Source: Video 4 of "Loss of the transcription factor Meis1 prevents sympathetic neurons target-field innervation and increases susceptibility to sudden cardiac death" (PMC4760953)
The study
The authors inactivate Meis1 in the mouse peripheral nervous system (PLAT-CRE::Meis1 LoxP/LoxP) and examine sympathetic neurons and the control of the heart. Part of the work uses cultured explants of the superior cervical ganglion, a sympathetic ganglion, from embryonic day 16 embryos.

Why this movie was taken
It is one of a set of movies of wild-type and mutant axons; this one is a mutant. Explants grown with Ngf were electroporated after 24 h with Rab5-GFP (green), which marks early endosomes, and filmed 24 h later on a confocal microscope at 37°C. A single panel shows a stretch of axon. The acquisition lasted 2 min; the file has 40 frames, but the frame interval is not stated. There is no scale bar or clock, and which end of the axon lies towards the cell body is not marked.

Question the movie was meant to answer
How do Rab5-GFP-positive endosomes behave along the axon of a sympathetic neuron without Meis1: do they move, oscillate or pause, in which direction and how fast?

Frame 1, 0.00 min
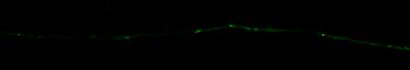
This is a single stretch of axon from a sympathetic neuron lacking Meis1, growing out of an embryonic ganglion in Ngf. Sympathetic neurons of this age depend on Ngf from their targets. In wild-type neurons, Ngf binds TrkA at the axon tip, the complex is internalised, and signalling endosomes are carried by dynein along microtubules to the cell body to sustain survival. Rab5, a small GTPase, recruits effectors that drive early endosome fusion and sorting, and marks an early stage of this route. In cultured mouse sympathetic neurons, most Rab5-positive TrkA endosomes in distal axons were stationary or shuttled over short distances, while Rab7-positive multivesicular bodies made most of the long retrograde runs (PMC5811214). Parked early endosomes are therefore not abnormal in themselves. The movie asks how Rab5 endosomes move without Meis1, a transcription factor that could affect them only indirectly, through the genes it controls.

At this moment the axon carries Rab5-GFP in discrete puncta, probably single early endosomes or tight clusters, unevenly spaced, with several near a gentle bend and long stretches holding few. The fainter signal joining them is probably cytosolic Rab5-GFP or endosomes too small to resolve, and it outlines a continuous axon without obvious large swellings. Rab5 is overexpressed, so endosome size may be altered. One frame cannot separate moving from parked endosomes, and with the cell body's side unmarked, any movement cannot yet be called retrograde or anterograde.

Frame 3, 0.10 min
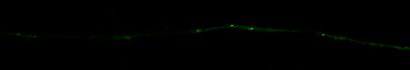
Most early endosomes stay parked over these few seconds while a few move, so motor-driven traffic still runs in this Meis1-deficient axon. The bright Rab5-GFP puncta at the bend and on either side of it barely shift, as expected of endosomes that are tethered or held between opposing motors. Just past the bend, one endosome of a close pair runs toward its partner, which drifts slightly to meet it, then nearly stops beside it. The mover brightens as its partner dims. Rab5 promotes such docking and fusion, but a faint second punctum remains, so overlap or a focus change is equally possible.

A fainter endosome further along that side steps steadily toward the bend, and another on the opposite side probably shifts away from it. All three share one direction along the axon, which would suit dynein-driven retrograde transport, but the cell body's side is unknown.

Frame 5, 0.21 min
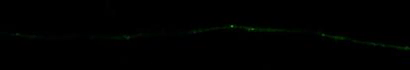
Traffic stays sparse and stop-and-go in this Meis1-deficient axon. The endosome nearest the bend on its sparsely populated side takes a short step away from it, then halts and dims to near the level of the surrounding axon. Its step follows the direction of the earlier movers, but the pause suggests that its motors detached, were opposed or met a local tether. The dimming probably reflects a slip out of focus or a spreading cluster. Loss of Rab5 from the membrane is possible, but bleaching alone is unlikely because the endosome at the bend stays bright. A second punctum, farther out on the same side, also fades without a traceable run.

The endosome at the bend and the bright one well beyond it hold position, so anchoring outlasts these brief movements. The close pair just past the bend first dims, then looks elongated or double again, which weakens the case for completed fusion and favours docking or overlap. Elsewhere, shifts are too small to separate oscillation from jitter.

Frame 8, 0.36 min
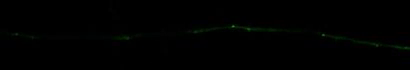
Here the system gives its first hint of back-and-forth movement. In the close pair just past the bend, the outer early endosome steps away from its partner, against the direction of the earlier movers. It then returns, or is lost, as the pair becomes a short streak and finally one punctum at the inner partner's position. Brief kinesin-dynein competition, or recoil on an elastic tether, would give such an excursion. One reversal is not yet sustained oscillation, and the single punctum could be fusion, overlap or loss of focus.

Farther out on that side, the faint endosome that had been stepping toward the bend sets off again in the same direction after a pause of a few frames. It takes two steps, brightens and halts just short of a fainter stationary punctum, which is then no longer distinct. This endosome alternates run, pause and run, probably as its motors detach and re-engage. The brightening may only be the overlap of two signals, so fusion is not shown.

The bright endosome between it and the bend stays parked, and the one at the bend shifts only slightly. Short, local movements still dominate in this Meis1-deficient axon.

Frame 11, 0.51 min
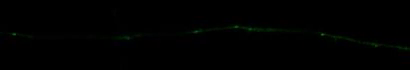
Parking in this Meis1-deficient axon proves reversible, because the early endosome at the bend, which I had called anchored, now lets go. It holds at first, then shifts in two short steps toward the inner endosome of the close pair while that neighbour stays nearly still, so the whole axon is not sliding. The shift runs against the earlier movers, so not all traffic here goes one way. A brief win by the opposing motor or slack in a tether would fit.

At the far end of the sparse side, a faint endosome drifts outward over several seconds, then a brighter punctum appears partway back. This may be a second reversal, but the next endosome inward also steps toward it and then disappears, so arrival or fusion of that one could account for the brightening.

The endosome that had dimmed nearest the bend on this side brightens again in place, favouring defocus over Rab5 loss. The bright one well beyond the bend stays parked.

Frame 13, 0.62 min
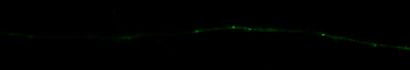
The endosome at the bend now reverses, giving the clearest back-and-forth movement so far in this Meis1-deficient axon. After its shift toward the inner endosome of the close pair, it edges back, then takes a longer step in the direction of the earlier movers. It recovers a little over half of its excursion, so it does not yet regain its first resting site. Its neighbours on both sides barely shift, and not with it, so the axon itself is not sliding. The opposing motor probably regained the upper hand, or a stretched tether pulled the endosome back. One excursion and partial return still does not establish a regular oscillation.

At the far end of the sparse side, the bright punctum vanishes between successive frames. It may have run out of view or left focus; the faint spot farther inward was already there beforehand, so it is not this endosome relocated. The fusion or reversal suggested there earlier therefore stays unresolved.

Well out on the other side, the endosome that ran toward the bend creeps slightly further that way and brightens. The other bright endosomes remain parked, including the one nearest the bend on the sparse side, so net transport is still slight.

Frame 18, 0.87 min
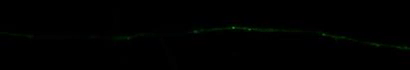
Two early endosomes that had looked parked make small, slow moves in this interval, in opposite directions. The one just on the sparse side of the bend slips away from the bend in the direction of the earlier movers, fast at first and then slowing to a near stop, and finally recovers about half of the distance. Its bright neighbour at the bend stays put, so this is organelle movement rather than axon sliding. Dynein or kinesin pulling briefly against an opposing motor or an elastic tether would explain the slowing and partial recoil. The endosome dims as it shifts, and a faint second punctum appears behind it. This could be a smaller endosome left behind or one unmasked by the move; fission cannot be shown.

The far endosome that had run toward the bend now reverses. It creeps outward over several frames, about as far as the sparse-side endosome slipped, and fades toward the end, while the bright endosome between it and the bend holds still. The same organelle has therefore moved both ways, although its outward leg is short beside its earlier run.

The others hold position despite flickering, including the remaining punctum of the former close pair, which dims and partly recovers. Short excursions still outnumber long runs in this Meis1-deficient axon.

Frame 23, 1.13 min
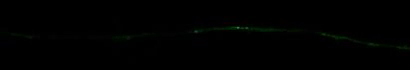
The early endosome at the bend makes a second excursion toward its neighbour, so its behaviour in this Meis1-deficient axon now looks more like repeated local back-and-forth. It stays parked for most of the interval, then jumps between the last two frames, against the direction of the earlier movers. Endosomes on either side do not make the same jump, so the axon is not simply sliding. Sudden engagement of the opposing motor, or release from a tether, would explain the long pause and abrupt step.

The neighbour, the remaining punctum of the former close pair, steps toward the bend, appears back near its old position, then lies closer again. Just before the jump, faint Rab5-GFP signal extends between them, and a third punctum separates them at the end. Small endosomes or a thin tubule could produce this, but fusion or fission cannot be shown.

The endosome on the sparse side stays put after its recoil. The bright one well beyond the bend dims in place, probably by defocus.

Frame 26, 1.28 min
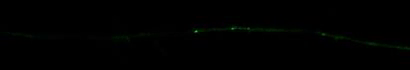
The early endosome at the bend reverses again, completing a second excursion and return. This strengthens the case for local back-and-forth movement in this Meis1-deficient axon, although two cycles do not prove a regular rhythm. It covers most of the distance in one quick step in the direction of the earlier movers, then creeps slightly and stalls. A rapid return followed by arrest would suit either an opposing motor regaining control or recoil to a tethering site.

Its neighbour barely moves during that step, then shifts away from the bend at the end. The two therefore finish farther apart, which argues against lasting fusion and against axon sliding. The faint punctum between them persists but also seems to lie closer to the bend; it could be a small endosome following the bright one or material left behind.

The endosome on the sparse side brightens without moving, probably by refocusing, though local endosome clustering is possible. The one well beyond the bend stays parked.

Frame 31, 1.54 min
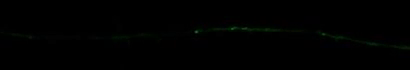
The shuttling now passes to the neighbour of the endosome at the bend, so in this Meis1-deficient axon more than one early endosome makes short back-and-forth moves. Having shifted away from the bend at the end of the last interval, this neighbour promptly steps back in the direction of the earlier movers, then holds for the remaining seconds. The endosome at the bend stays parked meanwhile, so each probably responds to its own balance of motors or its own tether rather than to axon sliding.

A faint punctum briefly resolves beside the neighbour, on its bend-facing side, and the two finish as a short streak; docking or overlap would explain this, and fusion cannot be shown. The endosome at the bend also looks drawn out toward the neighbour, perhaps by an adjoining small endosome or tubule.

The endosomes on the sparse side and well beyond the bend flicker in place, with no long run visible.

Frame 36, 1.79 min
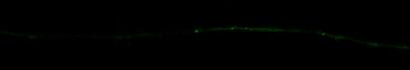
Directed transport reappears beside the shuttling neighbour in this Meis1-deficient axon. The short streak formed there resolves into two Rab5-GFP puncta and stays double for several seconds, so docking or overlap now fits better than fusion. Both then dim, and a brighter early endosome appears abruptly farther from the bend. It makes two similar steps toward the bend, in the direction of the earlier movers, and ends close to where the outer punctum had been.

This could be a new endosome arriving along the axon, or the outer punctum making a fast outward jump and a slower return, again suggesting opposing motors. Faint signal left at the old site favours a separate arrival but does not settle it. By the end the inner punctum is no longer distinct, which could reflect merging, overlap or defocus.

The endosomes at the bend, on the sparse side and well beyond the bend stay parked, so the movement belongs to the organelle, not the axon.

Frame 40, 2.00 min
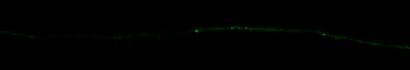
The early endosomes mostly park again as the movie ends. The newcomer beside the bend holds the position it reached, and its neighbours stay put, so its run has stopped, probably because its motors detached, were balanced or met a tether. A distinct Rab5-GFP punctum emerges about halfway between it and the endosome at the bend, shifts slightly further toward the bend, then holds. This is closer to the bend than the inner punctum had been, so the inner one may have moved on in the direction of the earlier movers instead of merging. The faint intermediate punctum seen beside the bend earlier could instead have returned to focus, and a bud from the newcomer remains possible. The endosome on the sparse side brightens without a lasting shift, probably by refocusing.

Over the whole movie, Rab5-positive endosomes in this Meis1-deficient axon pause for long periods, make abrupt short steps and sometimes reverse, so motor activity persists but carries little cargo far. Most clear runs head toward the sparse side, but without the cell body's side, a scale or a wild-type axon here, neither retrograde transport, speed nor a defect can be judged.

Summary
In sympathetic neurons, Rab5 organises early endosome fusion and sorting, while dynein and kinesins move endosomes along microtubules. Other work finds that most Rab5-positive TrkA endosomes in distal sympathetic axons are stationary or shuttle briefly, and that Rab7-positive multivesicular bodies carry most TrkA to the cell body (PMC5811214). In this Meis1-deficient axon, most Rab5-GFP endosomes likewise stayed parked and a few made short steps. Early on (0.00–0.21 min), several moved toward the sparse side of the bend and stopped. The farthest of those on the other side set off again by 0.36 min and crept on to 0.62, the longest traceable run at about 4% of the field's width, then backed slightly by 0.87. The endosome at the bend stepped away from the sparse side by 0.51 min, came partly back by 0.62, and made a second excursion and return at 1.13–1.28. The endosome on the sparse side slipped and partly recoiled by 0.87 min. Beside the bend, an endosome shuttled by 1.54 min, and one made a two-step run by 1.79, then parked by 2.00. The bright endosome well beyond the bend held its place throughout, and neighbours did not move together, so organelles moved rather than the axon. Competing motors or elastic tethers probably explain the reversals, but neither was imaged.

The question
The movie answers partly. Endosomes pause most of the time: the bright one well beyond the bend keeps its place from 0.00 to 2.00 min. Some move in short steps, and the intervals ending at 0.51, 0.62, 1.13 and 1.28 min show two back-and-forth excursions at the bend; this suggests oscillation but not a regular rhythm. Most clear runs head toward the sparse side, but the unmarked cell body prevents calling them retrograde. Speed cannot be given without a scale or frame interval. If frames are evenly spaced, roughly 3 s apart, fast runs could be missed: in hippocampal axons, following Rab5 endosomes faster than 2 µm/s took 2–4 frames per second (PMC6385319). In each of the two wild-type movies of the set, an endosome makes a stepwise run of about 9% of the field's width within 12 frames, and the other mutant axon shows almost no displacement. This fits reduced transport without Meis1, but scales may differ and four axons cannot establish it.

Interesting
First, endosomes gather and shuttle near the bend. This could mark microtubule ends, where other axonal vesicles pause in worms (PMC7873188), an adhesion or a local sorting site. I am moderately sure of the clustering but unsure of its cause; imaging microtubules, growing plus ends and adhesions across many bent and straight axons would test it.

Second, the endosome at the bend twice came back after leaving. The first return left it about a third of its excursion short of its original site, and the second was nearly complete. An elastic tether could do this, but opposing motors alone can reverse vesicles in a purified system (PMC10662051). The returns are fairly clear, the mechanism a guess. Faster imaging, with acute dynein or kinesin inhibition or disruption of actin, could separate these.

Third, neighbouring endosomes repeatedly came together and resolved again (0.10–0.36 and 1.54–2.00 min), suggesting docking or brief contact without completed fusion. Confidence is low, because overlap and defocus look alike and overexpressed Rab5 may alter fusion. Volumetric super-resolution imaging of endogenously tagged Rab5, with photoactivated endosomes to track content mixing, would test it.

